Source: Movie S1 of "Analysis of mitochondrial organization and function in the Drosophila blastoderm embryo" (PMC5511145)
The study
The authors image mitochondria in early Drosophila embryos, when nuclei divide near the surface without complete cell membranes between them, and test how mitochondria are arranged and what they do. They call each nucleus with its surrounding cytoplasm and organelles a "syncytial cell".

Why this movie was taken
It follows a marked set of mitochondria over time. The living embryo expresses Mito-PAGFP (nanos-Gal4 driver), a mitochondrially targeted GFP that fluoresces strongly only after 405 nm activation; no drug or RNAi is described. One whole syncytial cell (red outline) is activated; a neighbouring one (green outline) is the comparison. The outlines are drawn regions, not fluorescence. Pseudocolour shows intensity on a rainbow scale. The matching figure is in interphase of nuclear cycle 12. Single panel, 11 frames, printed clock 0.00 to 4.43 min (unclear whether decimal minutes or min.s). Scale bar 10 µm. The exact moment of activation is not labelled.

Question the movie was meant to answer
Where is the fluorescence in the outlined cells and their surroundings after activation, and does this change with time?

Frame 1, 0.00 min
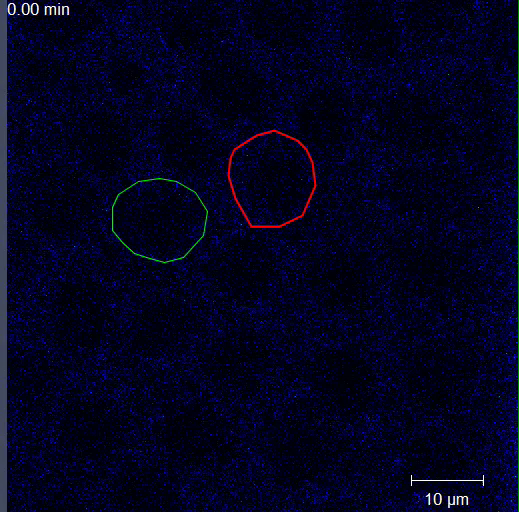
The cortex of this embryo is a single shared cytoplasm holding many nuclei, each organising its own territory. In the syncytial blastoderm, centrosomes sit above each interphase nucleus under an actin cap [PMC5419478] and send microtubules down around it, while short membrane furrows, 1–3 µm deep in interphase [PMC4359736], partly separate neighbours. Below, the cytoplasm stays open toward the yolk, so organelles have no complete barrier between nuclei. Mitochondria, supplied maternally, can be carried along microtubules by kinesin and dynein, and they provide ATP for rapid nuclear cycles.

Mito-PAGFP sits inside these mitochondria, driven in the germline by nanos-Gal4 and loaded into the egg. Once photoactivated, it marks existing organelles, so its later position reports whether mitochondria stay with their nucleus, move to a neighbour, or pass the protein on by fusing with unmarked mitochondria.

For now the reporter appears essentially unactivated in target and comparison alike. Smoothed, the weak signal everywhere resolves into an array of dark, nuclear-sized patches, one in each outline and about one per 120 µm², the density expected of cycle 12. They are almost certainly nuclei, which exclude mitochondria. The comparison nucleus lies about 16 µm from the target's; four other nuclei are closer. This baseline says nothing yet about mitochondrial mobility.

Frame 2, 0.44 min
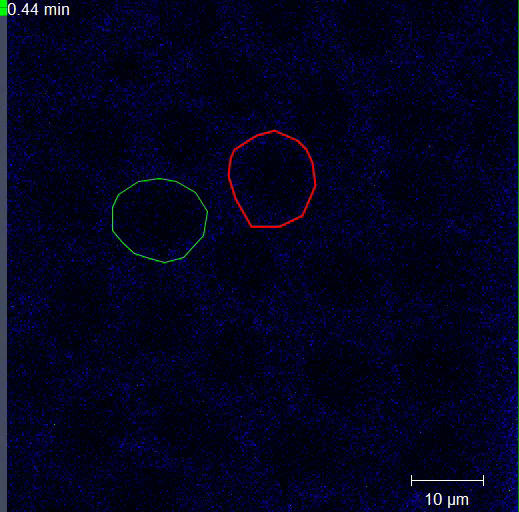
The mitochondria of both syncytial cells remain essentially dark, so the photoactivatable reporter in the target has not visibly been switched on. Its signal is still no stronger than that of the comparison neighbour or the surrounding cortex. The overall dimming, about 4%, is too small to read as a loss of mitochondria and is comparable to detector noise or slight bleaching.

The array of dark, nucleus-sized patches has held its arrangement across the whole field, including the patch inside each outline. Random noise would not keep that pattern, so this supports the reading that the patches are nuclei excluding mitochondria. The array has slid together by roughly half a micrometre, so the nuclei keep their places relative to each other, as expected in interphase, while the cortex or embryo drifts slightly.

Individual mitochondria may well be moving, but with every organelle equally dim their exchange would be invisible. This second baseline shows that background signal does not build up on its own.

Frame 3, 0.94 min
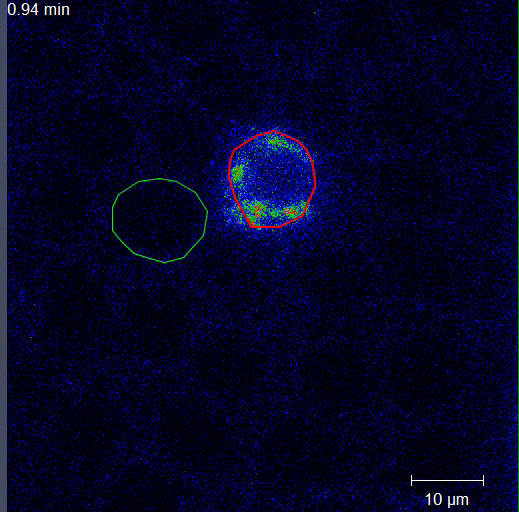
Mitochondria of the target syncytial cell now carry activated Mito-PAGFP, so the 405 nm pulse fell between these two frames. The light converts the chromophore of protein already inside the organelles; new synthesis and import could not produce so local a rise in half a minute.

The lit mitochondria form an uneven, broken ring around a dimmer centre about 7 µm across. The whole territory was activated, so this strongly supports the earlier reading of the dark patch as a nucleus that excludes mitochondria. The densest groups lie along the ring, with few on one flank, suggesting that mitochondria cluster in the perinuclear cytoplasm, probably along microtubules. Weak signal over the nucleus may be out-of-focus mitochondria.

A faint fringe reaches 2–3 µm past the outline, most clearly at the corner nearest the comparison cell. It could be stray activation, blur or early movement; one frame cannot tell. The comparison cell's mitochondria remain dark, so no exchange with it is detectable yet.

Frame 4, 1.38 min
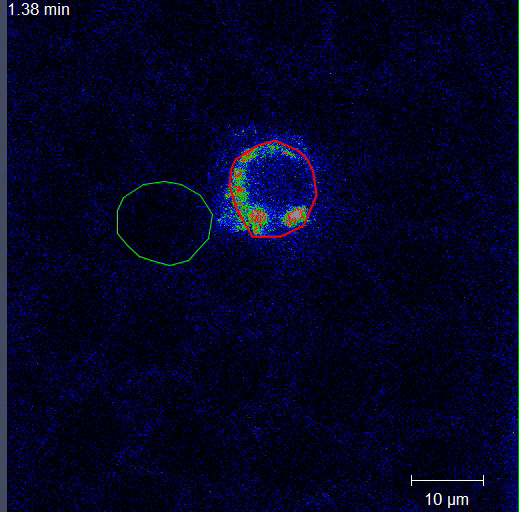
The lit mitochondria have rearranged within their own syncytial cell rather than spreading away from it. On the side opposite the thinly populated flank, separate patches have become a nearly continuous band hugging the nucleus, while the string of mitochondria along the adjoining lateral side has resolved into two compact, brighter clusters with a gap between them. Motor-driven movement along microtubules could produce micrometre-scale shifts like these in under half a minute, but a small change in focal depth could bring different parts of the mitochondrial shell into view.

The clusters are brighter than before, yet the territory's summed signal has risen by only about 7%. Mitochondria packing together or coming into focus could explain this. Further activation is less likely: only the previous frame gap was lengthened, so the pulse probably ended before 0.94 min. The nuclear space is clearer, supporting its exclusion of mitochondria.

The whole territory has shifted about 1 µm, with the outline redrawn to follow. Unlit nuclei across the field have shifted about 0.8 µm the same way, so this is bulk movement of the cortex or embryo carrying nucleus and mitochondria together. The fringe toward the comparison cell persists without clear advance, and that cell's mitochondria remain dark.

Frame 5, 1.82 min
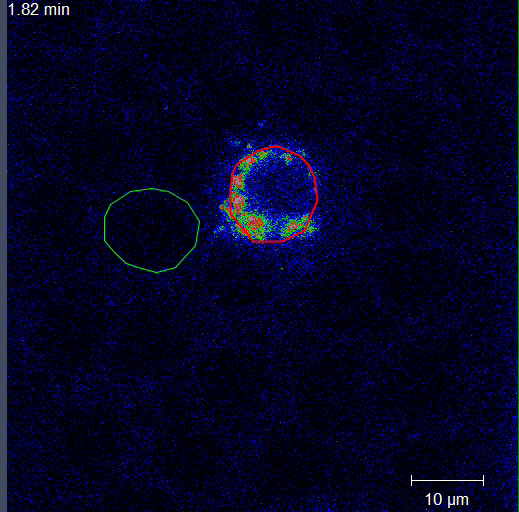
The lit mitochondria keep regrouping around their own nucleus while remaining almost entirely in its territory. On the flank facing the comparison cell, the near-continuous band has broken into separate bright clusters, and the compact cluster at the far lower corner has loosened and dimmed at its core. Short, motor-driven runs along microtubules could do this, but so could a focal change. Brightening in one group as another dims argues against continued activation as the main cause.

The fringe now resolves partly into small spots within 1–3 µm of the outline, so some of it probably is real mitochondria at the territory's edge, either activated there or recently moved out. None has reached the comparison cell, which stays dark.

The cortex or embryo has drifted again: the unlit nuclei on every side, including those around the comparison cell, have moved together by about 1.2 µm. The drawn outlines have separated by almost 2 µm along a different direction, in which the nuclei did not move, so the wider gap comes from redrawing rather than from the two cells parting.

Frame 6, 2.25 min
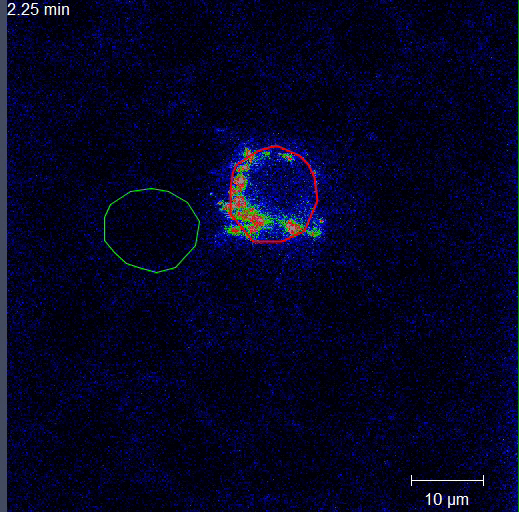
A few lit mitochondria now sit just outside the drawn territory, while most remain packed around their own nucleus. Beyond the corner nearest the comparison cell, where there were only faint specks, a distinct cluster lies 1-2 µm past the outline, and a smaller one has separated at the opposite lower corner. Because these protrusions point in opposite directions while the outline stays fixed, simple drift of the whole territory does not explain them. Short outward runs on microtubules probably contribute, though mitochondria rising into focus would look similar. The outline is not a membrane, so crossing it need not mean leaving the nucleus's domain.

The far-corner cluster has become compact and bright again, so its earlier loosening was probably a passing fluctuation in position or focus rather than lasting dispersal.

The comparison cell's mitochondria stay dark, with over 3 µm of cytoplasm still separating its outline from the nearest bright cluster: there is local movement at the edge, but no detectable exchange between these two cells.

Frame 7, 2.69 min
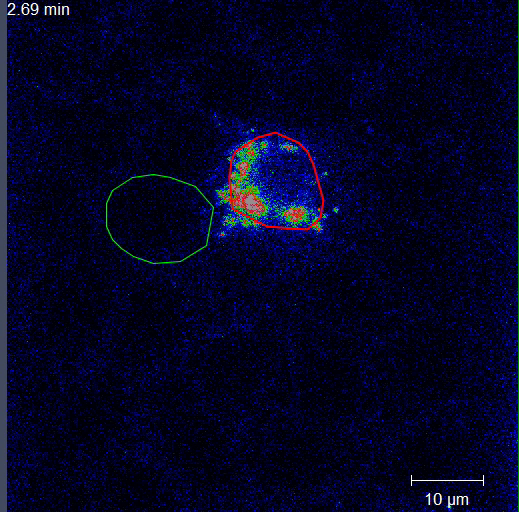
The nucleus and its lit mitochondria have moved together. The dim nuclear space, the mitochondria beside it and both outlines have all shifted about 1.5–2 µm in the same direction, and so have the unlit nuclei throughout the field. This is bulk movement of the cortex or the embryo rather than organelles migrating independently.

Within that moving territory, mitochondria near the comparison cell have condensed into one compact, very bright mass, while the cluster just outside it has dimmed. Some may have moved back toward the nucleus, perhaps by dynein-driven transport. Yet the territory's summed signal rose by almost a fifth, which inward movement in one plane cannot produce, so lit mitochondria have probably also come into focus. A small spot farther out, about 3.5 µm beyond the target outline, suggests that a few mitochondria are still straying, but its origin cannot be traced.

Both outlines have been redrawn larger, and the gap between the comparison outline and the nearest lit mitochondria has narrowed to about 2 µm. Most of this comes from the redrawn boundary, not from mitochondria advancing. The comparison cell's mitochondria remain dark, so retention around the parent nucleus still outweighs any exchange.

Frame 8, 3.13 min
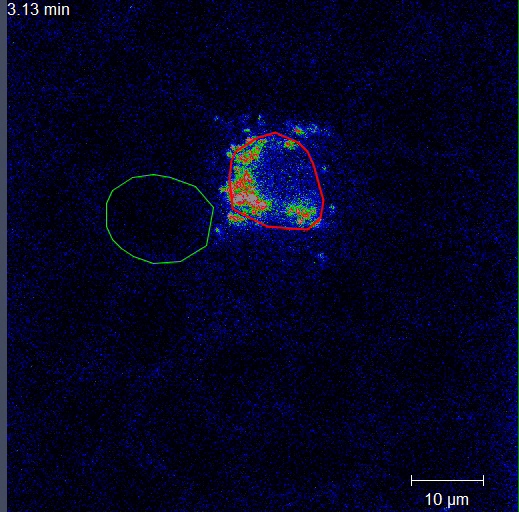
Lit mitochondria now fray outward on several sides of the territory, although most still hug their own nucleus. A bright cluster and fainter spots lie about 1.5–3 µm beyond the end away from the dense lateral side, where little was lit before, and a dim spot sits nearly 4 µm past the far lower corner. Because both outlines are unchanged, the unlit nuclei have hardly moved and spots appear in different directions, bulk drift cannot explain them all. Short outward runs along microtubules are plausible, as are lit mitochondria entering the focal plane; the frame interval is too long to trace their paths.

The compact mass near the comparison cell has stretched along the nuclear margin, and the far-corner cluster has loosened again, so this clustering looks reversible.

One spot, probably the straying one seen before, lies within about 1 µm of the comparison outline. Inside that outline mitochondria remain dark. On other sides, however, some of the farthest spots lie nearer to an unlit neighbour's nucleus than to their own, so a few marked mitochondria may already sit in those territories, having moved there or been lit by stray activation.

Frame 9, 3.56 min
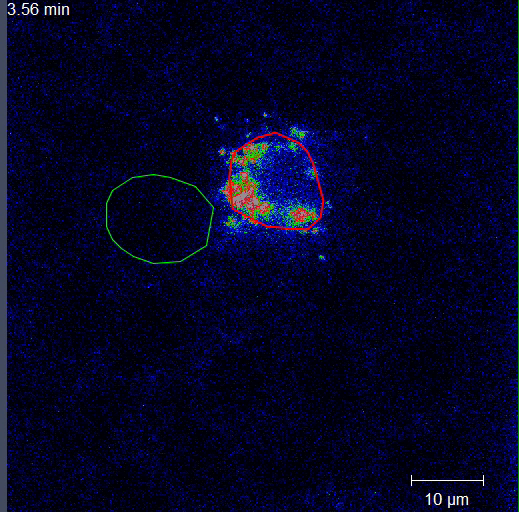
The mitochondria are drawing back into tight groups around their nucleus, so the fraying seen before has not grown into steady outward spread. The long lateral band has split into a smaller group and a larger, brighter mass nearest the comparison cell, and the far-corner cluster has compacted for the second time. This repeated loosening and packing fits back-and-forth motor transport on microtubules, though focal changes could add to it.

At the edge, a few mitochondria shift without net escape: a spot beside the upper end of the band sits about 1 µm farther out, while signal outside the opposite flank has dimmed. Two stray spots, about 4 and 5 µm beyond the outline, have barely moved, so they are probably real mitochondria, paused or tethered rather than travelling.

The spot close to the comparison outline has vanished without one appearing inside. It may have retreated or left focus; that cell's mitochondria remain dark, so transfer is still undetected.

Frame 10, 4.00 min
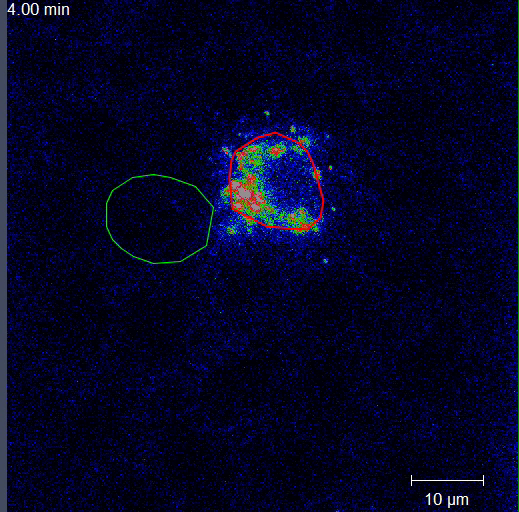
The perinuclear mitochondria are redistributing again without leaving their nucleus. A bright group now sits on the upper nuclear margin where only weak signal lay before, so the ring is more continuous there. The far-corner cluster has loosened for a third time, spreading toward the territory's edge, while the mass nearest the comparison cell keeps its dense core. Repeated regrouping fits short motor-driven runs along microtubules, though some groups may be changing focus.

At the sparse flank, a new small spot lies about 2 µm outside the outline, possibly a mitochondrion that moved out or rose into focus. Of the two farthest strays, one has vanished. The other has shifted only about 0.6 µm, and unlit nuclei on that side have drifted by about the same amount in the same direction, so it has stayed put relative to the cortex. A third stray, about 2.5 µm beyond the upper nuclear end, has also moved less than half a micrometre. Both fit paused or tethered mitochondria.

The group just outside the corner nearest the comparison cell has slid about 1 µm without getting closer. That cell's mitochondria remain dark, roughly three minutes after activation.

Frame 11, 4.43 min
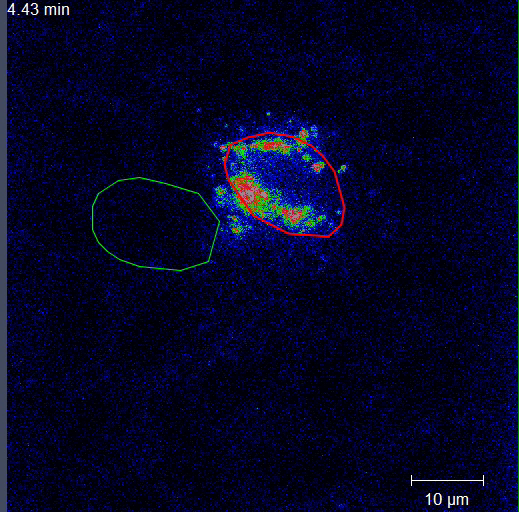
The lit mitochondria have gathered into two bands along opposite sides of a now elongated nuclear space. The upper group has merged into a narrow band, and the far-corner cluster has drawn inward and brightened beside the main mass, while the flank between these bands has thinned. The unlit nuclei have not drifted, so bulk movement does not explain this. Both outlines have been redrawn longer, so the authors probably saw both territories lengthen. Entry into mitosis is a plausible explanation: in the authors' movie of a dividing syncytial cell, mitochondria flank a similarly elongated clear space before two daughter territories appear. No DNA or spindle marker confirms it here; cortical distortion or a focal shift could look similar.

At the edge, a group facing the comparison cell has separated about 1 µm outward, yet still lies roughly 2 µm from that cell's outline. The far lower stray has faded in place, whereas the one beyond the upper nuclear end has not moved, so at least one still fits a paused or tethered mitochondrion.

The comparison cell's mitochondria remain dark. Over about 3.5 minutes, mitochondria rearranged locally and a few strayed, but most stayed with their nucleus, without detectable transfer to this neighbour.

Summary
In the syncytial blastoderm, nuclei share one cytoplasm, and other work shows that microtubules and short furrows organise a territory around each. Activated Mito-PAGFP tests whether mitochondria respect these territories. At 0.00 and 0.44 min the reporter was essentially dark, with unlit nuclei forming a regular array. By 0.94 min the target's mitochondria were lit, forming a broken ring around its nuclear space. From 1.38 to 4.00 min they repeatedly clustered, loosened and regrouped around that space, probably through short motor-driven runs along microtubules, although focal changes could contribute. Faint spots lay 1–3 µm outside the outline from 1.82 min and brighter groups from 2.25 min, reaching about 5 µm; some later vanished, and others stayed in place. Between 2.25 and 2.69 min the target and all the unlit nuclei shifted together by about 1.6 µm, with smaller shared shifts earlier: bulk movement, not transport. At 4.43 min the mitochondria flanked a lengthened nuclear space in two bands. Most stayed with their nucleus throughout. Whether this retention is active, structural or simply slow movement is not shown.

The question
After activation, fluorescence stays mainly in the target's perinuclear mitochondria from 0.94 to 4.43 min. It changes in arrangement, with minor spread into the adjoining cytoplasm; about 20–30% of lit signal lies outside the hand-drawn outline from 0.94 to 4.00 min, with no steady increase. The comparison cell's mitochondria show no detectable activated reporter at any time: that cell stays as dark as unactivated cortex, although lit groups come within about 2 µm of its outline and one spot came within about 1 µm at 3.13 min. The location question is answered clearly for these two cells over about 3.5 minutes. Exchange is only partly answered: four unlit nuclei lie closer to the target than the comparison nucleus does, and some strays (3.13–4.43 min) sit nearer to such a nucleus than to their own. One plane is shown, weak transfer could be missed, and no complete division is followed.

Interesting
1. Mitochondria remain denser on the nuclear flank facing the comparison cell (0.94–4.43 min). The microtubule array may be asymmetric, or the section tilted or activation uneven. The pattern is clear; the cause is not. Test: z-stacks with tubulin and centrosome markers.

2. By 4.43 min the target's outline and nuclear space have lengthened, with mitochondria along both long sides, and the comparison outline has also lengthened. The authors' division movie (Movie S2) shows a similar two-sided arrangement before daughter territories form, so near-synchronous mitotic entry is plausible; the dark spaces of other unlit nuclei are too noisy to confirm it. Confidence is high for the shape change, moderate for mitosis. Test: Histone-RFP and a spindle marker, filmed through division.

3. The target's summed signal rises in every interval, to about 1.8 times its 0.94 min level by 4.43 min, as displayed. Lit mitochondria may rise from below, since activating light also penetrates deeper; focal drift or slow activation by the imaging light could mimic this. In Movie S2 the signal first falls after activation, so a steady rise is not automatic. Confidence is high for the increase, low for its cause. Test: time-lapse volumes with summed intensity, with and without dynein or kinesin inhibition.

